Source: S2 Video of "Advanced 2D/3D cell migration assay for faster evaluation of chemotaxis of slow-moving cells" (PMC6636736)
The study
The authors add a small hydrogel-walled compartment, the "migration arena", to a commercial chemotaxis slide (a narrow channel between two reservoirs), and test whether the response of slow-moving cells to a chemical gradient can be read from cell positions at the start and end of an experiment.

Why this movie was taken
It belongs to the validation of the arena with HT-1080 human fibrosarcoma cells embedded in a 3D collagen I matrix (1.5 mg/ml). Fetal bovine serum (FBS) rises from 0 to 10% across the arena, in the direction of the white arrow (upwards). The arena is about 400 µm wide along the gradient and 70 µm high; cell-repellent PEG hydrogel barriers, which let soluble molecules through, close it at the top and bottom of the picture. Single panel, phase contrast, no fluorescent marker; cells lie at different depths, so some are out of focus. One frame every 10 min for 24 h; clock at lower right. Scale bar 100 µm.

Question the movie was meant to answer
How do cells in a 3D matrix move and distribute within the arena over 24 h in a serum gradient, and what do they do at the barriers?

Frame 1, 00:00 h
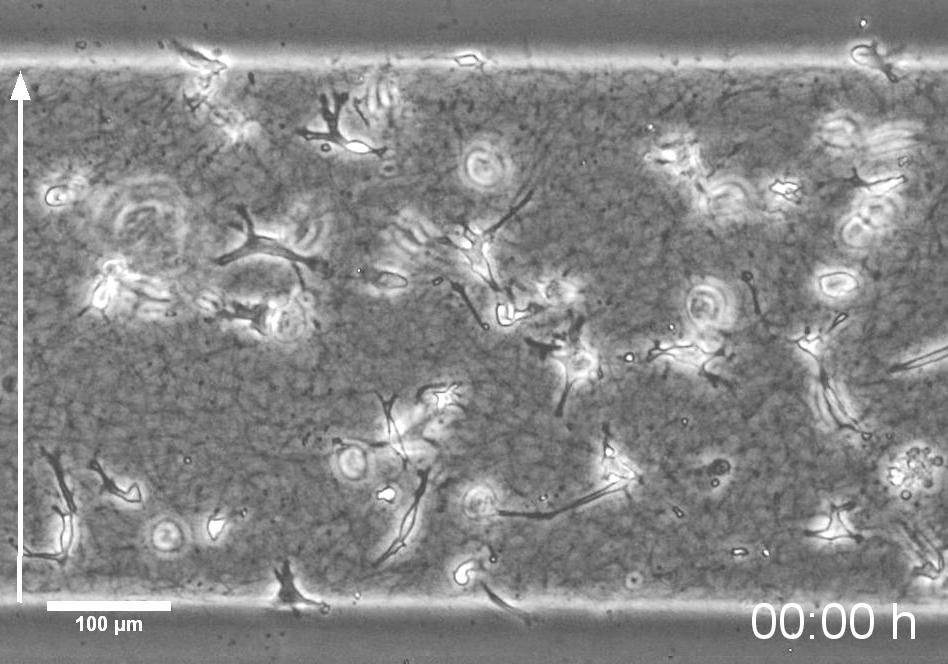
HT-1080 fibrosarcoma cells are embedded in a fibrous collagen I gel, visible as a fine mesh between them, and serum rises from the low-serum barrier to the high-serum barrier along the arrow. In other work, these cells move through collagen mesenchymally: actin-driven protrusions grip fibres through β1 integrins, actomyosin pulls the body forward, and the protease MT1-MMP widens pores that are too tight for the nucleus. Serum carries growth factors and lipids such as LPA that can bias protrusion up the gradient or simply make cells move faster. The experiment asks which, since directed migration should shift the population toward high serum while faster random movement alone should not. The PEG barriers let soluble factors through but give cells little to hold, so they should stop cells rather than attract them.

At the start, the cells have already spread into the matrix. Many are spindle-shaped or branched, with thin arms reaching along different directions, so I see no common polarity yet. Others are compact and round, perhaps not yet spread or preparing to divide, and one granular, fragmented cell is probably dying. Cells occupy the whole width of the arena, and a few already touch each barrier, so later contact there need not mean chemotaxis.

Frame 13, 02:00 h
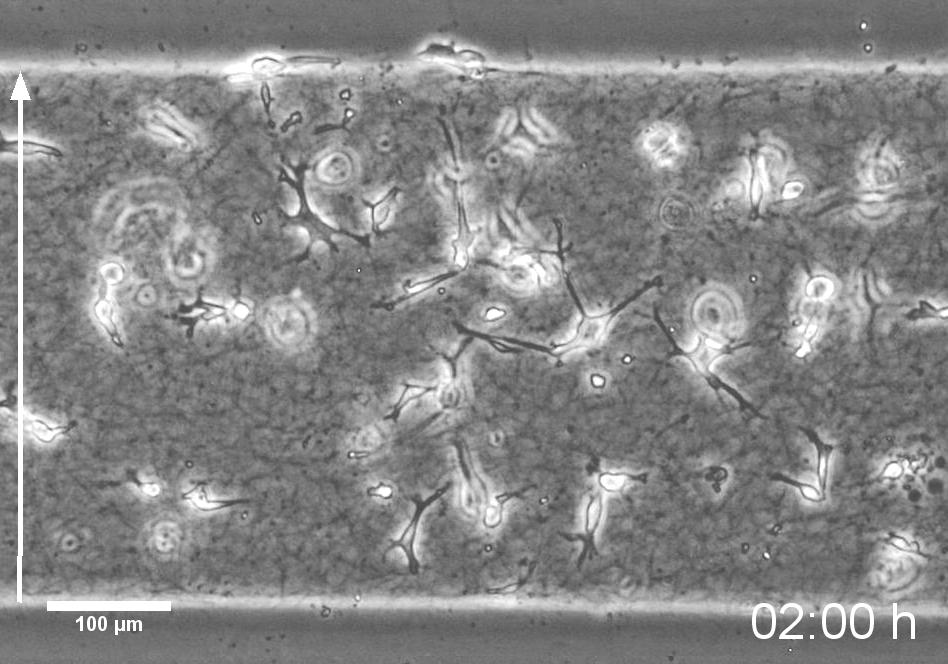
The HT-1080 cells are actively exploring the collagen, and most remodel their arms within tens of minutes. Arms extend, branch and retract in several directions, including across and down the gradient, while some round cells barely move. Competing actin protrusions probably pull each cell body until one adhesion site wins.

One branched cell near the high-serum barrier travels roughly 50 µm up to it within about an hour, then flattens along it, as does another already there. The barrier thus blocks advance but does not stop spreading. The low-serum edge loses the prominent cell that touched it. Both fit chemotaxis, but so few cells could also do this at random, and I see no clear population shift yet.

In the low-serum half, a long-armed cell retracts, rounds up and divides around 01:20; its probable daughters are spreading again by 02:00. Another, near high serum, rounds and now looks two-lobed, probably dividing. The fragmented cell scatters further, supporting death.

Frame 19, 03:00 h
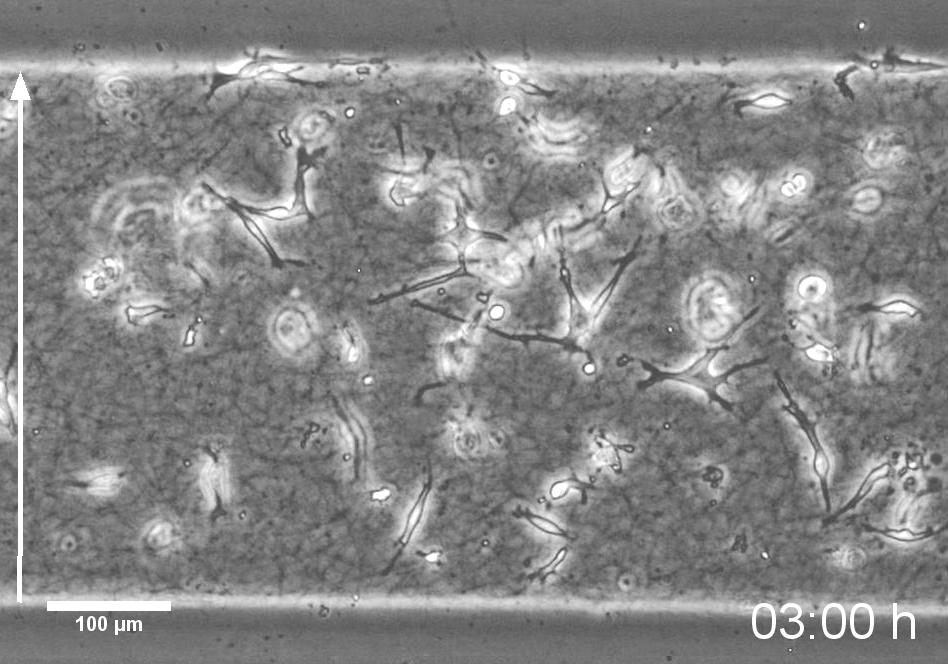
The HT-1080 cells split into movers and cells held in place, and direction is still mixed. One central cell appears between arms pointing opposite ways and travels roughly 50 µm diagonally up-gradient in about 40 min, trailing a long arm. Beside it, a three-armed cell reshapes its arms while its body hardly shifts, supporting the idea of competing adhesions pulling against one another.

Near high serum, another cell climbs, then turns into a spindle across the gradient before reaching the barrier, so it has not simply been flattened by contact. A third cell comes in from the edge of view and stays stretched along the barrier. One earlier occupant, though, extends an arm back into the collagen and rounds up there, so contact is not permanent. At low serum, a cell touching the barrier soon moves off, while others drift toward it.

A rounded cell in the upper half becomes a tight doublet by 03:00, probably dividing, so later cell counts will mix migration with proliferation.

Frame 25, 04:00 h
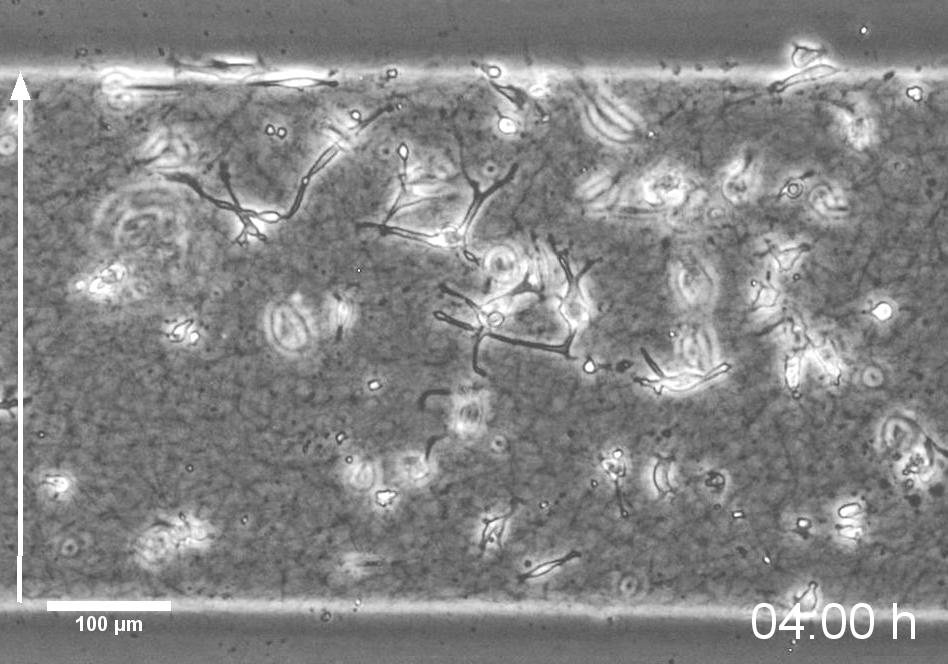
The HT-1080 cells keep migrating in mixed directions, though some moves favour high serum. One long spindle in the low-serum half pulls in its arms, branches and travels about 60 µm up-gradient in the hour, ending beside another branched cell. The spindle near the high-serum barrier, which I described as stopping short, reaches it by about 03:30 and stays there, as neighbours elongate along the edge. However, another cell moves down to the low-serum barrier by 03:40, and a spindle reaching toward that barrier retracts, rounds and withdraws. Serum is therefore not a strict steering cue.

Arm remodelling need not move the body: the four-armed central cell becomes a crescent almost in place, probably because it releases some adhesions while keeping others.

Proliferation probably continues. One bright rounded cell becomes lobed, then gives way to two spreading, branched bodies, and a deeper round cell elongates and resolves into two. The earlier doublet shrinks to one small ring by 03:40, so its division remains unconfirmed.

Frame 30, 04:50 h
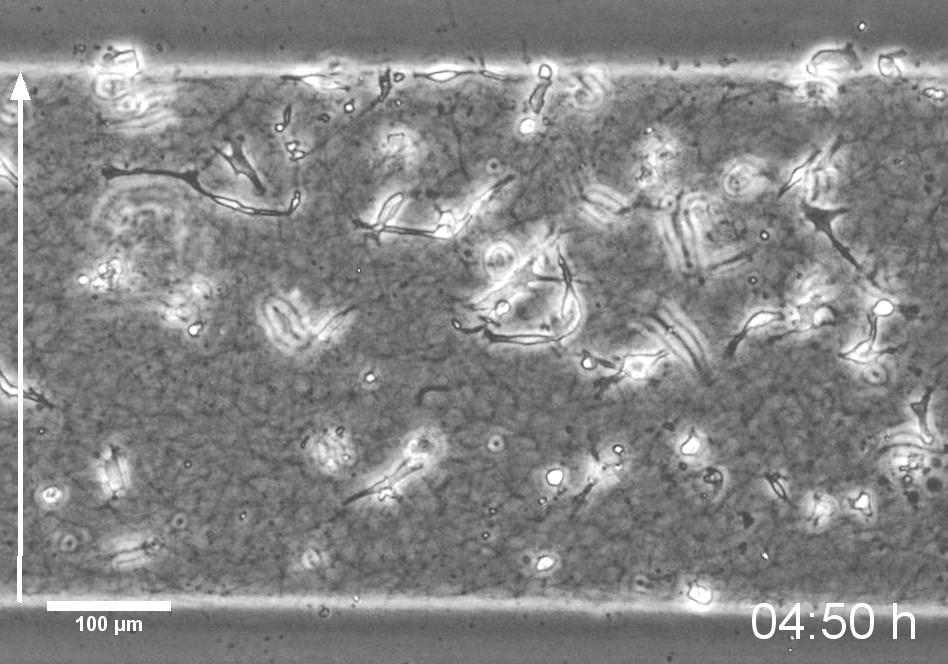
Both PEG barriers now act as tracks along which HT-1080 cells crawl. At high serum, one spindle travels roughly 75 µm along the edge and becomes compact, while another cell moves a similar distance the opposite way. A cell on the low-serum barrier does the same, covering about 85 µm before rounding. Motility at both edges argues that blocked cells follow the boundary, not that serum holds them there. Several bodies overlap the high-serum edge, perhaps on a sloping or uneven wall, but none goes deep into the hydrogel.

Inside the collagen, direction stays mixed. A cell in the low-serum half moves about 40 µm up-gradient and sideways, then rounds. In the high-serum half, a cell stretches across the gradient, then gathers into a triangular body with a long arm pointing down-gradient, probably as adhesions turn over and the winning protrusion changes.

A spindle near the low-serum barrier also shortens and rounds. It may be entering mitosis or simply losing adhesion, and no division is visible yet.

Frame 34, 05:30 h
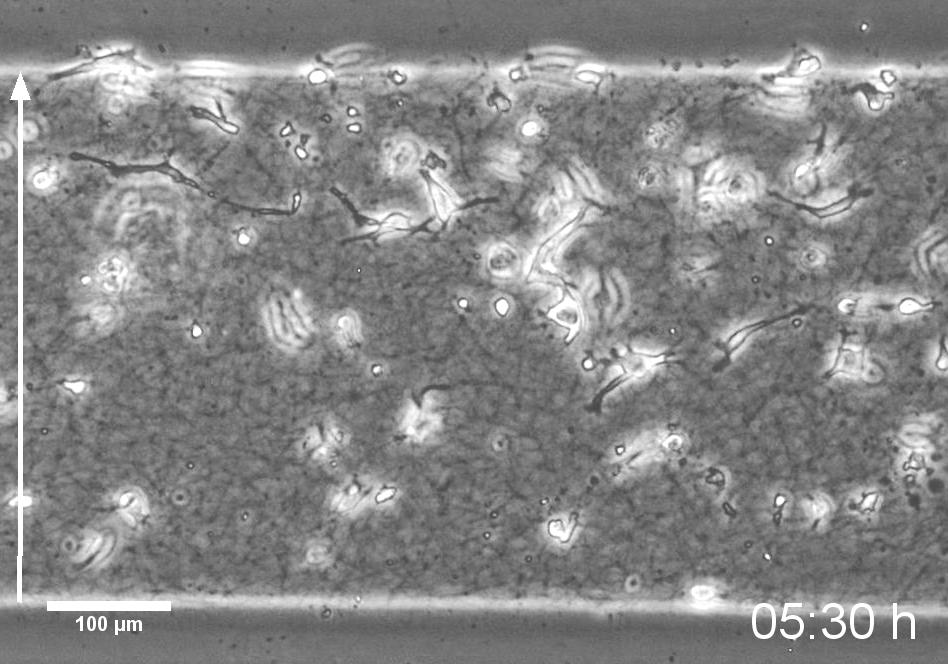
The HT-1080 cells redistribute their arms mainly by sudden detachment. A central cell loses an arm of roughly 80 µm almost entirely between 05:00 and 05:10 as its body gathers at the opposite end, probably because adhesions fail under actomyosin tension. A small three-pointed piece remains near the old tip and rounds up by 05:30; it may be torn-off cytoplasm or a separate small cell. The long process in the high-serum half does the reverse: its leading end advances about 25 µm while its far end stays anchored.

Some moves favour serum: a branched cell climbs about 40 µm, and the triangular cell gives up its down-gradient arm, but then spreads across the gradient. In the low-serum half, however, two compact cells move in opposite directions and meet. The rounded cell on the low-serum barrier steps about 20 µm into the collagen by 05:10, then returns, so contact there is reversible too. Neither barrier is visibly breached.

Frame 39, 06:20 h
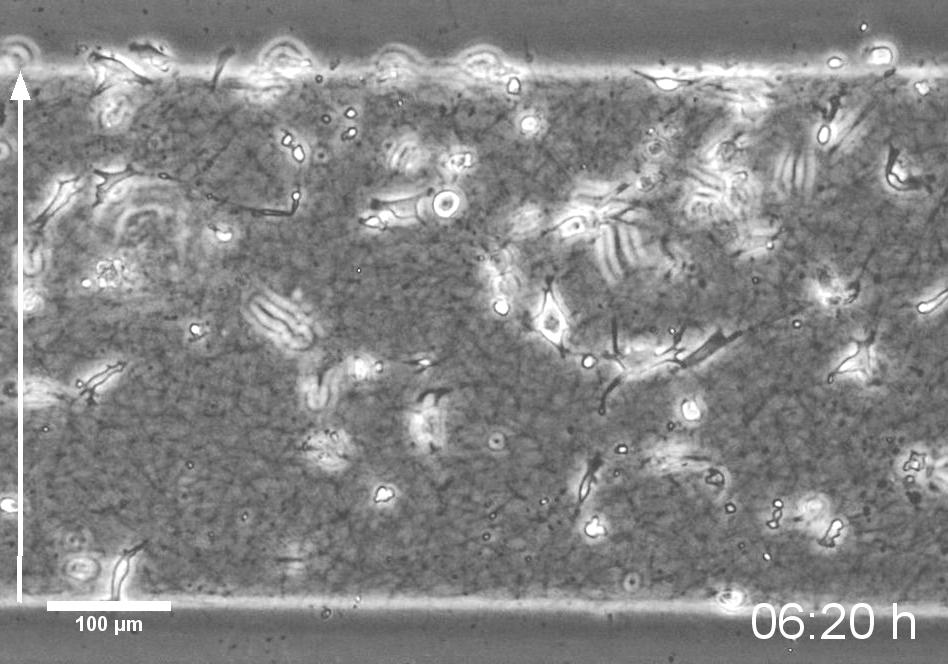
The HT-1080 cells remain mechanically anchored while their leading ends advance, and the fronts still do not agree on a direction. In the middle of the arena, a spindle pushes a broad front about 40 µm sideways and slightly down-gradient. By 06:00 it meets a many-armed cell, while its thin tail stays stretched behind. Its advance then stalls, which could be contact inhibition or simply the tail's hold. Near high serum, a compact cell meets the tip of the very long cell at 05:50, stretches from it down-gradient and is separate again by 06:20. Meanwhile the long cell's middle thins to beads and its far segment stays fixed, so adhesion release probably limits its speed.

Individual moves look unbiased: a low-serum cell climbs roughly 35 µm and rounds, while another descends to the low-serum barrier and touches it end-on. The population is already tilting, though. The low-serum half holds about 36% of the cell-covered area, against about 45% at the start, although rounding and focus also affect that area. At high serum, a spindle reaches the barrier by 05:50. Later, a thin process overlaps the hydrogel edge, but I cannot tell penetration from a sloping wall.

An arm-bearing cell becomes a ring by 05:50 and stays round, probably in mitosis, though it has not divided.

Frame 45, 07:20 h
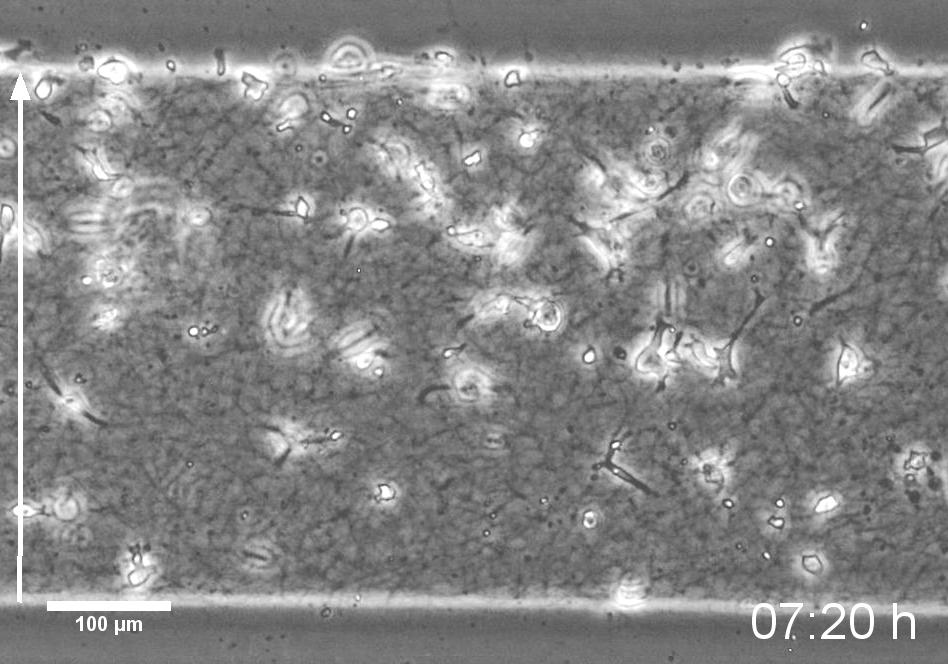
The rounded HT-1080 cell in the high-serum half that I thought was in mitosis now divides: its single ring becomes two smaller, touching rings at 06:40, about 50 min after rounding. The daughters start to put out arms by about 07:00, probably regripping collagen as cortical tension relaxes.

The central spindle's stall was temporary. It draws away from its many-armed neighbour, loses its long sideways tail and swings an arm up-gradient by 07:20, so retraction of the tail probably freed it to turn. A compact cell climbs about 40 µm into the gap between them. Near high serum, the very long cell's body gathers up and leaves a tail segment of about 40 µm in the matrix. That segment's far end extends an arm and then rounds into a small body, so it is either torn-off cytoplasm or a second cell.

A rounded cell glides about 85 µm along the low-serum barrier in 40 min, then stalls, while another travels along the high-serum edge. Motility thus remains strong even at low serum. Yet cells now texture roughly 60% of the high-serum edge, against about a quarter at the start, and the low-serum half stays thinned: a shift toward serum is visible in the population although single cells still turn freely.

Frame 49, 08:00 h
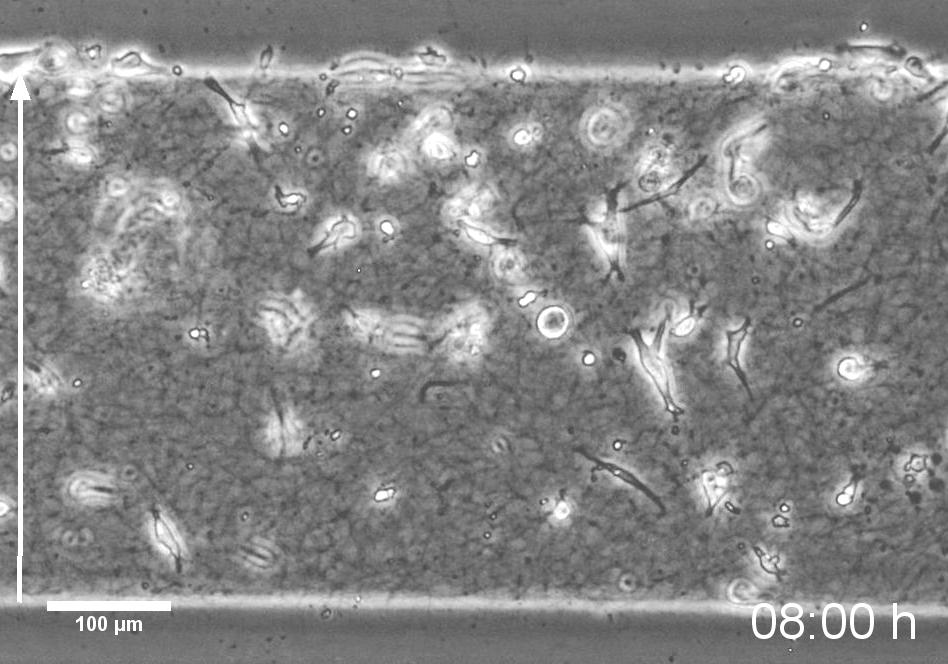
The HT-1080 cells keep changing polarity without agreeing on the serum direction. In the middle of the arena, the spindle that swung an arm up-gradient draws it back, broadens into a triangle at 07:30, then puts out a long down-gradient arm by 07:40. Its many-armed neighbour also stretches down-gradient. Meanwhile, a Y-shaped cell in the low-serum half loses its up-gradient arm and becomes a straight spindle about 80 µm long, probably because the two opposed arms hold the strongest adhesions.

A nearby central cell rounds into a smooth, bright ring by 07:40 and stays undivided at 08:00, probably in mitosis.

Near low serum, one cell climbs roughly 30 µm away from the barrier. The stalled barrier cell sets off again, covering about 90 µm along the edge, so its pause was temporary. At high serum, several cells flatten along the barrier, but one compact cell there gives way to a spindle in the collagen, arm still reaching the edge. That barrier now holds far more cells than at the start, so arrivals outnumber departures even though turnover continues.

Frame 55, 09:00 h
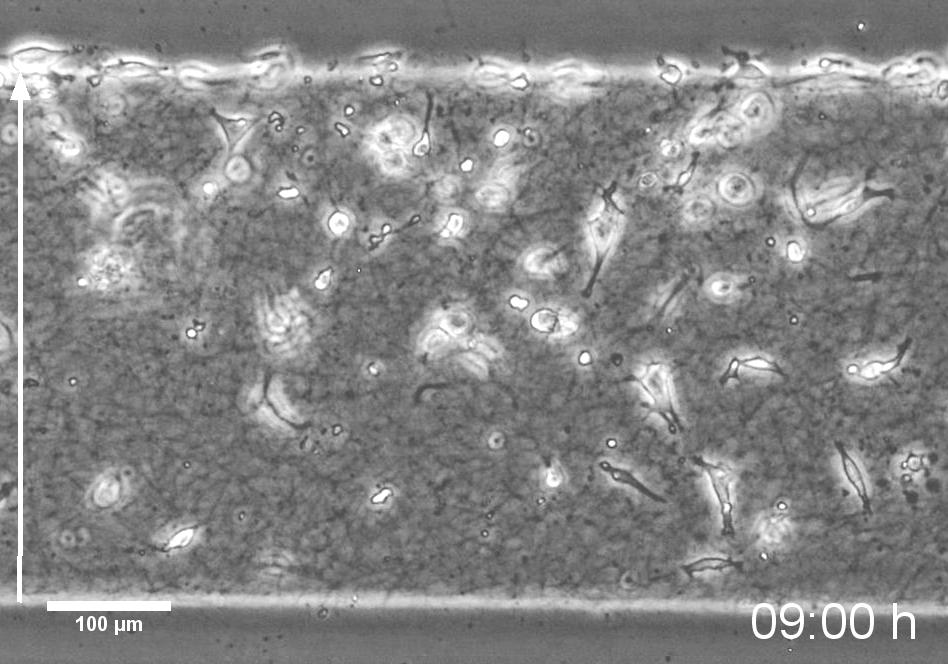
The HT-1080 cells now line much of the high-serum barrier, while the low-serum edge is almost bare, the clearest asymmetry so far. A deep, round cell about 40 µm below the high-serum barrier elongates at 08:20, climbs to it by about 08:40 and flattens there. Two cells at or near the low-serum barrier draw back, and one of them stretches across the gradient about 30 µm into the collagen. This fits a serum bias, but crawling along the edge, cells entering from the side and division could also change these counts.

Individual polarity remains unstable. A central spindle extends an up-gradient arm at 08:30, then collapses across the gradient; a low-serum spindle rounds and re-extends sideways. Two compact low-serum cells stretch along the gradient, but that shows an axis, not a direction.

The central mitotic ring becomes lobed at 08:30, about 50 min after rounding, and by 09:00 two adjacent bodies are visible, probably daughters at different depths.

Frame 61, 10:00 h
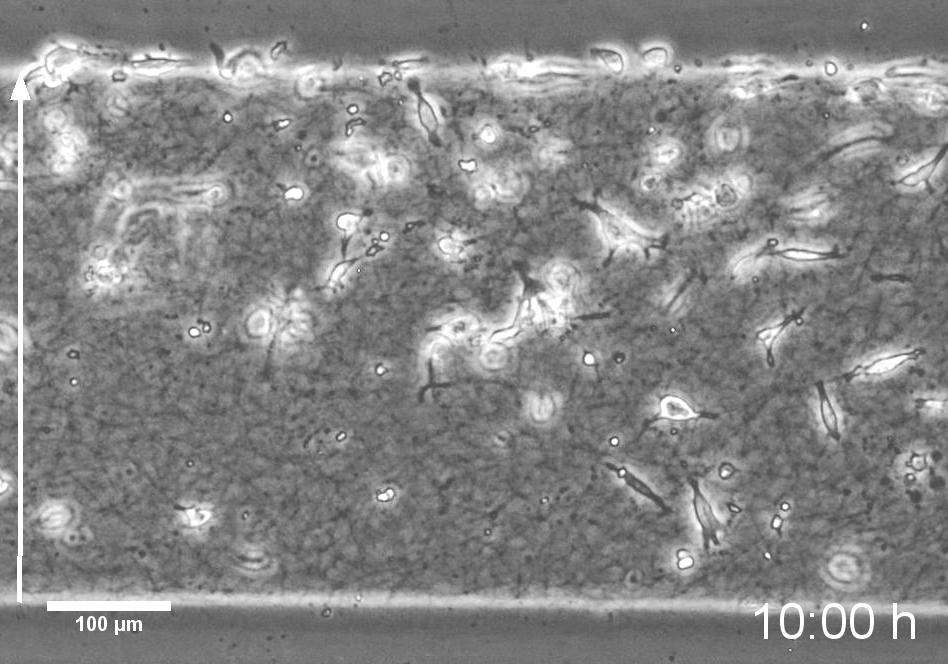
The HT-1080 cells now climb more often than they descend, strengthening the case for serum bias. Three in the low-serum half or middle rise roughly 50-60 µm: one shortens, travels compactly and becomes a spindle again, one leaves focus as it climbs, and one reaches a deeper neighbour by about 09:30. Exceptions remain: a deep cell drifts about 35 µm down-gradient, and a spindle touches the low-serum barrier before withdrawing and rounding into a two-lobed body, possibly dividing.

Near high serum, one cell anchors an arm close to the barrier by 09:30, then its body follows about 35 µm, as expected if adhesion at the tip lets actomyosin haul it forward. The Y-shaped cell also climbs to the edge. Several bodies overlap the hydrogel margin slightly, without clear deep entry.

The central post-mitotic cells sprout many short, shifting protrusions, then consolidate into fewer, larger arms by 10:00, supporting the division and probably reflecting renewed competition between adhesions.

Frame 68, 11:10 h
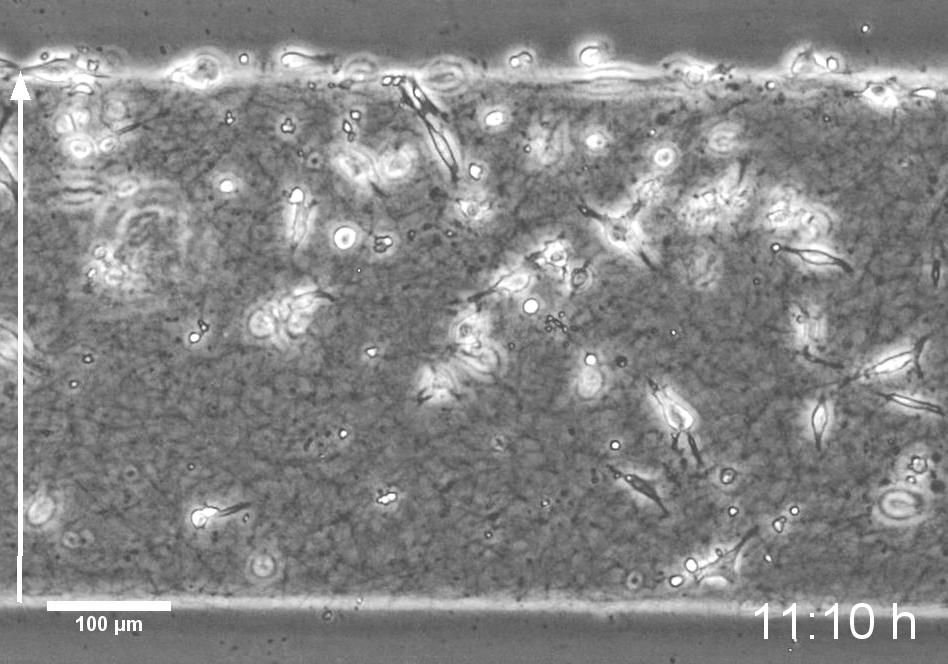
The HT-1080 population stays skewed toward high serum, with the high-serum barrier crowded and most of the low-serum edge bare, but turning is not suppressed. A deep cell near low serum climbs roughly 50 µm, and another emerges from a central cluster and climbs about 40 µm after 10:40. Against this, a low-serum spindle stretches across the gradient, then gathers and ends about 45 µm closer to low serum.

The two-lobed low-serum cell separates into two bodies by 10:20, which supports division. One stays small and round; the other becomes a thin spindle that overlaps the low-serum hydrogel margin from 10:30 to 11:00, then is back in the collagen by 11:10, so it gained no lasting hold.

At high serum, a spindle with one end near the barrier stretches about 90 µm back into the collagen. From 10:40 a second, shorter cell lies alongside its upper end. Arrival does not fix polarity.

The central many-armed group separates into a spindle and a deeper body between 10:20 and 10:40. A compact body that was already beside them stays, with new beaded remnants, possibly torn off as adhesions outlasted contraction. In the high-serum half, a spindle rounds into a smooth ring by 11:00, probably in mitosis.

